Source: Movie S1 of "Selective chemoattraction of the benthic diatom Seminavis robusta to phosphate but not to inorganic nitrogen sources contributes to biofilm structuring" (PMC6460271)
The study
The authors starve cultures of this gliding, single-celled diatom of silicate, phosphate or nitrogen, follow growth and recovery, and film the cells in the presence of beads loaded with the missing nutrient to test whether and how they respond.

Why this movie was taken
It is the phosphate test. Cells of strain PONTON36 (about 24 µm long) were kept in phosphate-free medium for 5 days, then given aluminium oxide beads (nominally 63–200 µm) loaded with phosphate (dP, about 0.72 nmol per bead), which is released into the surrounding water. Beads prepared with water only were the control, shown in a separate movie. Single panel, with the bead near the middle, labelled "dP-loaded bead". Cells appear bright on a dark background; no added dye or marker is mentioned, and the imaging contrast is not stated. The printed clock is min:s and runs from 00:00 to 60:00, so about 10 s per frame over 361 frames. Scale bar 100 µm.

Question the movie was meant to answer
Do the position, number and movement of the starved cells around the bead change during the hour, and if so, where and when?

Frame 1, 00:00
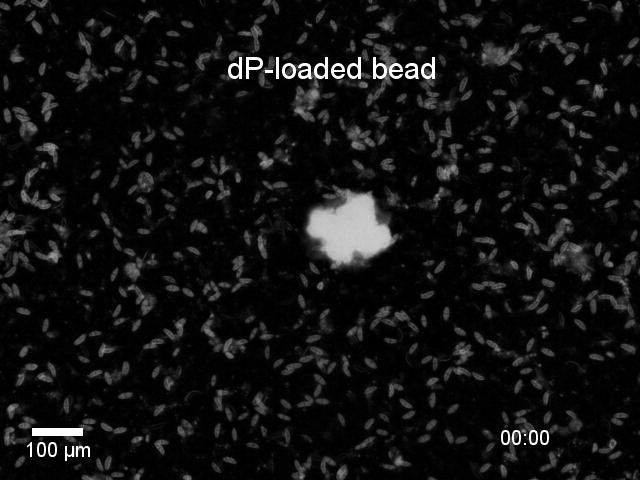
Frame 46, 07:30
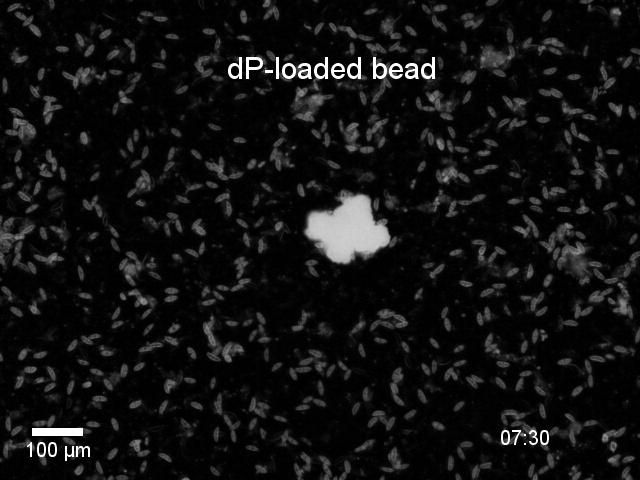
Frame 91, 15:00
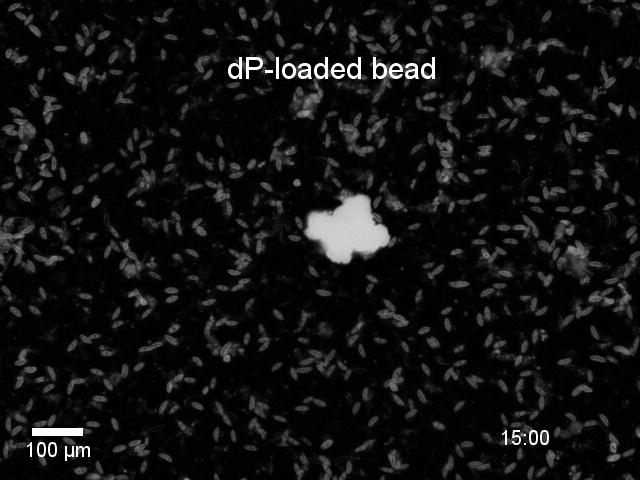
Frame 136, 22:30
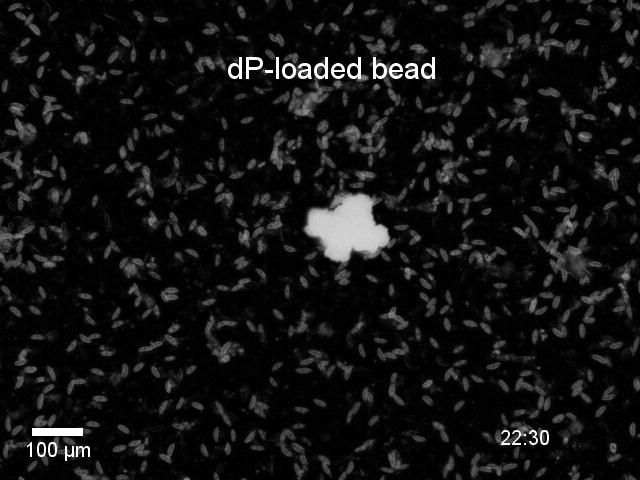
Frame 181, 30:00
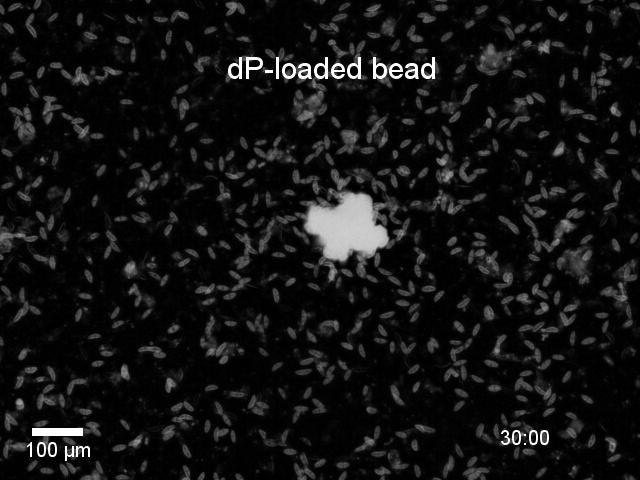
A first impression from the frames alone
Resting cells restart gliding first near the phosphate source, and activity then spreads outward. The notes' 10 s movement measurements show the quiet population restarting within 100 µm of the bead at about 13 min, then at 100-150 µm, and mostly at 20-22 min beyond that. The water-only control recovered without a clear order from its bead. Attraction alone would redistribute cells that are already gliding; here phosphate may also release cells from rest (chemokinesis). Free phosphate should cross 100 µm in seconds, so the delay of over ten minutes needs slow release from alumina, slow refilling of internal phosphate or ATP, or a signal relayed between cells. Few cells lie near the bead at that time, and some movers are arrivals rather than restarted residents.

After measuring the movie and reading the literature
Early movement near phosphate is mostly newcomers
In one movie, movement picks up first beside the phosphate bead, but mainly because newcomers gather there: only 1 of 11 cells or objects resting within 100 µm had left by 18 minutes, against 16 of 105 far away.

What could not be tested comes first. There is one phosphate movie, few cells rest near its bead (11 isolated ones within 100 µm), and most movers there could not be traced to where they began. Whether phosphate itself wakes cells needs experiments not in this paper's movies.

After an early slow-down, the starved diatoms are nearly still at 5-10 min. Movement, measured as changing cell area, then returns first beside the bead: half-rise at 14-15 min within 100 µm, about 17 min at 100-200 µm, 20 at 200-300 and 23.5 beyond 400. The absolute amount of moving area is likewise higher near the bead. None of the three other movies shows this order.

The idea that resting cells wake in that order is not supported. I followed residents to their own departure. After correcting for cells passing over them, 1 of 11 within 100 µm and 7 of 33 within 200 µm had left by 18 min, against 16 of 105 beyond 300 µm. A second test found 0 of 15 near objects leaving by then, but it includes debris and missed one cell that did leave, at 11-12 min. Several near cells left at about 21-26 min, overlapping the group departure of far cells at 23-26 min.

Some measurements lean the other way. Without the correction, 14 of 33 within 200 µm against 26 of 105 far had left by 20 min (p=0.077); the distance correlation reached p=0.007 when censored at 20 min; and the innermost ring of resident pixels thinned early. The pictures show that many of the near flags are passing cells, debris or bead rim, but a moderate early effect remains possible.

The near activity is better explained by newcomers. From 13 to 19 min, non-resident cell area within 100 µm rose fourfold, about ten times the resident area lost. Far movers drifted toward the bead from about 16 min, unlike the far ring of the control, though inward bias close to the bead was not significant. That these cells came from outside is inferred from accounting.

The authors report the attraction (Figs 2, 3) but not restart times. Their speeds peak later near the bead than farther out, and bulk phosphate slowed starved cells. The related paper on silicate and pheromone beads describes the same kind of gathering.

Left over: residents at 200-300 µm left somewhat early (16/66 against 24/228, p=0.007, uncorrected), possibly chance. All four movies show swings in activity across the field, a caution for reading any timing as a nutrient response.

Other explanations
1. Phosphate wakes resting cells from the bead outward. For: total activity order and the uncorrected trends above. Against: after correction 1/11 within 100 µm and 7/33 within 200 µm vs 16/105 far by 18 min; 0/15 objects. With 11 near residents a moderate effect cannot be excluded. About 8%.
2. Earlier release at middle distance. For: 16/66 objects at 200-300 µm left by 18 min vs 24/228 beyond 300, p=0.007 uncorrected, seen in all four quadrants though only 1/14 in one; corrected template count 7/25. Against: ring chosen after looking, several rings tested, neighbours not independent, one movie. About 10%.
3. Field-wide restart independent of phosphate (light, settling, handling). For: quiet and active phases without bead order in 3 of 3 other movies. Could explain the far-field restart (about 60%) but not the near-first pattern.
4. Denominator or imaging artefact in total activity. Against: absolute density is ordered too, drift at most 1 px per frame. About 3%.
5. Slow release, internal refilling or relay as the cause of an outward restart: untestable here, and not needed without such a restart.

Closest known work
PMC6460271 (source, opened): same movie; reports the accumulation and combined taxis and kinesis; no restart analysis. PMC6331598 (opened, passages only) is the nearest other paper: same diatom, silicate and pheromone beads, cells gather within 10 min and roughly double their speed near the attractive bead; different cues, and the passages read do not separate residents from arrivals. PMC4742965 (search opening only): silicate-directed motility, different nutrient. What is left as new is only a correction: in this one movie, near-first activity is mainly not early restart of residents.

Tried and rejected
First template script and first tracker gave no output and were rewritten. Tracing near movers to their origin failed. Uncorrected template departures were rejected as restart times near the bead because passing cells trigger them. Tracker speeds are limited by the linking gate, so speed change of single movers was not tested. Tests the causal claim needs but that cannot be run: more phosphate-bead movies, uniform phosphate given to resting cells, pre-soaked beads.

